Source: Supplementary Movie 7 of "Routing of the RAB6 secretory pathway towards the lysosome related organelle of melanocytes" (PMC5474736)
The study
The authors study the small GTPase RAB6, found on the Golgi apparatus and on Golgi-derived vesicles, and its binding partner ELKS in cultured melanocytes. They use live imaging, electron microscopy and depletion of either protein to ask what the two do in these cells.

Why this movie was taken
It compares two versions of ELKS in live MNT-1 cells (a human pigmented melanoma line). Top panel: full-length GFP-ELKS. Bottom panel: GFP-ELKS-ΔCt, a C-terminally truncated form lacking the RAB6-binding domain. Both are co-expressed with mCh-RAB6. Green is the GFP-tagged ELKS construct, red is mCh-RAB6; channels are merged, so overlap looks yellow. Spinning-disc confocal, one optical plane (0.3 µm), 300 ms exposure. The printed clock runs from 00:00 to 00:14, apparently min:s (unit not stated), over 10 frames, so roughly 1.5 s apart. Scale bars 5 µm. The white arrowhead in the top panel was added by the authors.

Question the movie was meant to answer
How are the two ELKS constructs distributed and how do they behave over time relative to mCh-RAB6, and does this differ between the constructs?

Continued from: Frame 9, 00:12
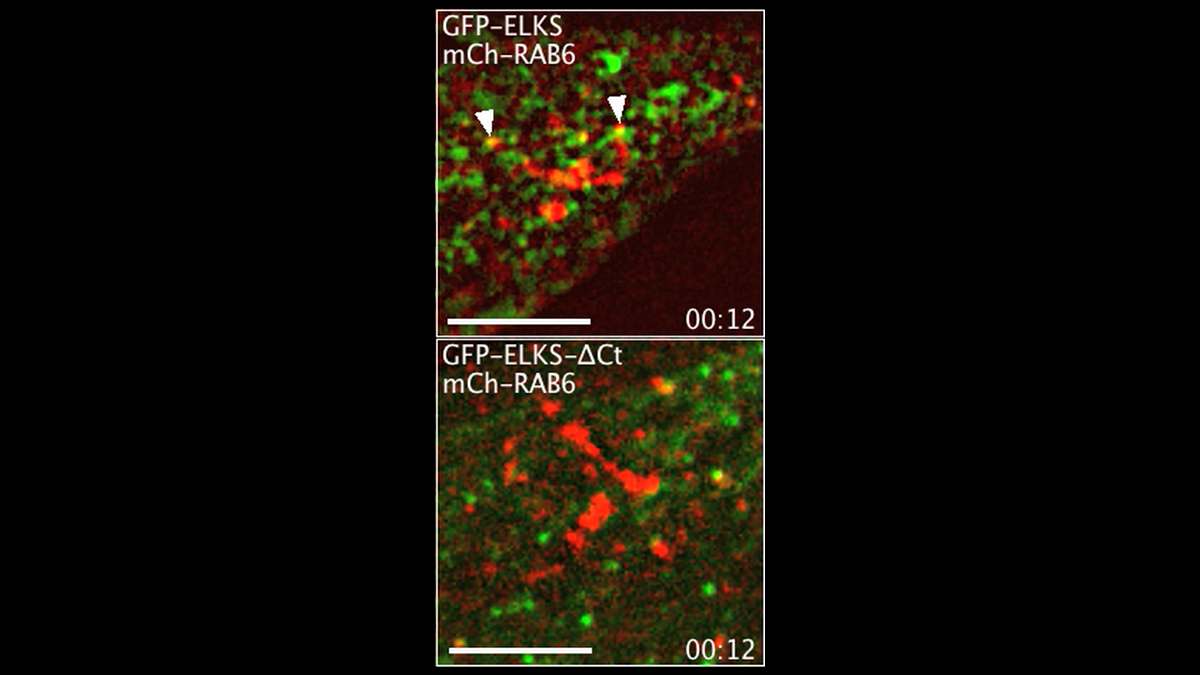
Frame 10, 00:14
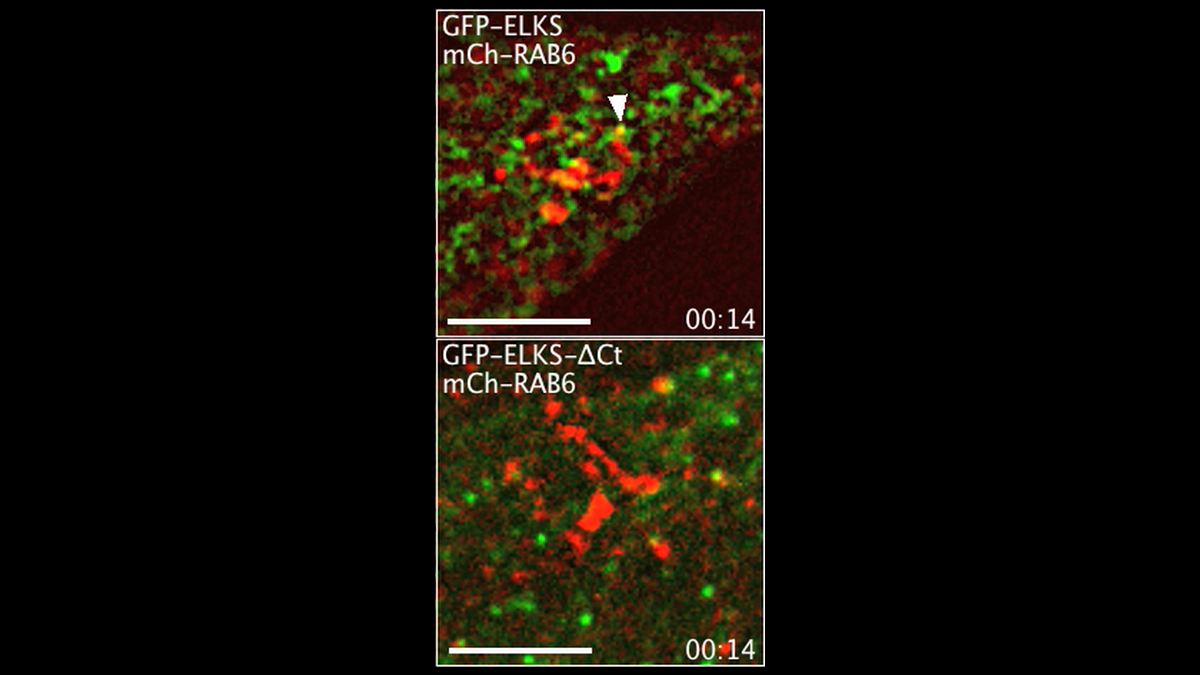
Full-length ELKS keeps hold of one RAB6 structure while losing another. At the tip of the outer Golgi element, RAB6 and ELKS now form one compact spot, almost in place and set apart from the arm below. This fits a carrier held at an ELKS platform after leaving the arm, though docking or fusion is not shown. The arm's faint joint has partly recovered, which favours a shift in plane over a lasting division. The other marked pair is gone. Two RAB6 bodies with little ELKS now lie about 1.1 and 1.4 µm away; either is within motor-driven range, so its fate is uncertain. ELKS overlap on the central Golgi element has risen again.

In the ΔCt cell, the ribbon's upper arm has thinned and broken into beads, or partly left the plane, still nearly free of ELKS-ΔCt. The outer contact and two other pairs persist. Over the whole movie, about a third of small RAB6 structures away from the full-length cell's Golgi lie on ELKS-rich spots, against about an eighth expected from nearby positions; in the ΔCt cell, apart from its few lasting pairs, the match is close to chance. Losing the C-terminus thus goes with less ELKS on RAB6 membranes. The scarcity of patches needs another explanation, perhaps expression level or focal plane, because in HeLa cells ELKS1 mutants that cannot bind RAB6 still form puncta [PMC10267580].

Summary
RAB6 marks Golgi membranes and the carriers that leave them. In other cells, ELKS scaffolds at cortical patches bind RAB6 and help carriers dock and fuse; in neurons ELKS1 is stationary and captures mobile RAB6 cargo [PMC7360120]. Here, full-length ELKS formed many patches throughout the imaged part of the cell and overlapped parts of the Golgi elements from 00:00, with overlap rising and falling. Small RAB6 structures met ELKS repeatedly. Most pairings lasted one or two frames, but one about 1.7 µm from a bright peripheral patch stayed nearly in place from 00:00, weakened in RAB6 at 00:09 and had lost it by 00:11 while ELKS remained. The outer Golgi element put out a RAB6 tail, clear by 00:06–00:08, which rounded at 00:09 and was gone by 00:11. At that element's opposite tip, ELKS and RAB6 overlapped from 00:08 and formed a compact spot by 00:14. ELKS-ΔCt stayed mostly diffuse with sparse, rather static puncta. The RAB6 ribbon beside them remodelled, briefly joined a neighbouring RAB6 body by a thin tubule at 00:09, and was partly beaded by 00:14, almost free of ELKS-ΔCt, although a few pairs persisted. Capture, fission and fusion remain inferences.

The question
The movie answers this partly. Full-length ELKS is in many patches and ELKS-ΔCt is hazy and sparse in every frame. On Golgi RAB6, full-length ELKS is clearly enriched at some times (00:00, 00:09, 00:14) and hardly above its dense surroundings at others (00:03, 00:04, 00:11), whereas ELKS-ΔCt never rises clearly above its surroundings on the ribbon. Away from the Golgi, about a third of small RAB6 structures in the full-length cell lie on ELKS-rich spots, against about an eighth expected by chance; in the ΔCt cell, setting aside its lasting pairs, the match is near chance (15% against 13%). Duration does not separate the constructs: full-length ELKS keeps one RAB6 punctum for about 9 s, but ELKS-ΔCt keeps an outer contact from 00:00 to 00:14. The result supports C-terminus-dependent association with RAB6 membranes. It does not show that the C-terminus makes the patches, since RAB6-binding mutants of ELKS1 remain punctate in HeLa cells [PMC10267580]. One cell per construct, and possible expression and focal differences, limit it.

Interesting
First, RAB6 leaves while ELKS remains at the long-lived pair (00:09–00:11), and a weak RAB6 spot lies beside the same patch at 00:12. ELKS may be a reusable platform where carriers fuse or shed RAB6. Confidence is low, because the carrier may have left the plane. Simultaneous two-colour TIRF with a pH-sensitive cargo would test fusion at the cell surface, and a melanosome marker would test the other likely target: a companion movie from this study reports RAB6 vesicles immobilised at VAMP7-positive melanosomes.

Second, ELKS-ΔCt keeps a RAB6 contact for 14 s. The truncated protein may join endogenous ELKS through its coiled coils, as proposed for another ELKS1 truncation [PMC10267580], or bind another partner. I am confident that the contact persists, but not of its cause. Expressing ELKS-ΔCt in ELKS-depleted cells, and comparing overlap with shifted channels in many cells, would help.

Third, full-length ELKS fluctuates on Golgi elements, and at one tip it brightens and gains RAB6 overlap between 00:06 and 00:09, then stays there. RAB6 might recruit ELKS before carriers leave, or patches may lie above or below the Golgi. Confidence is moderate for the change and low for recruitment. Fast volumetric imaging, FRAP and RAB6 depletion could distinguish these.

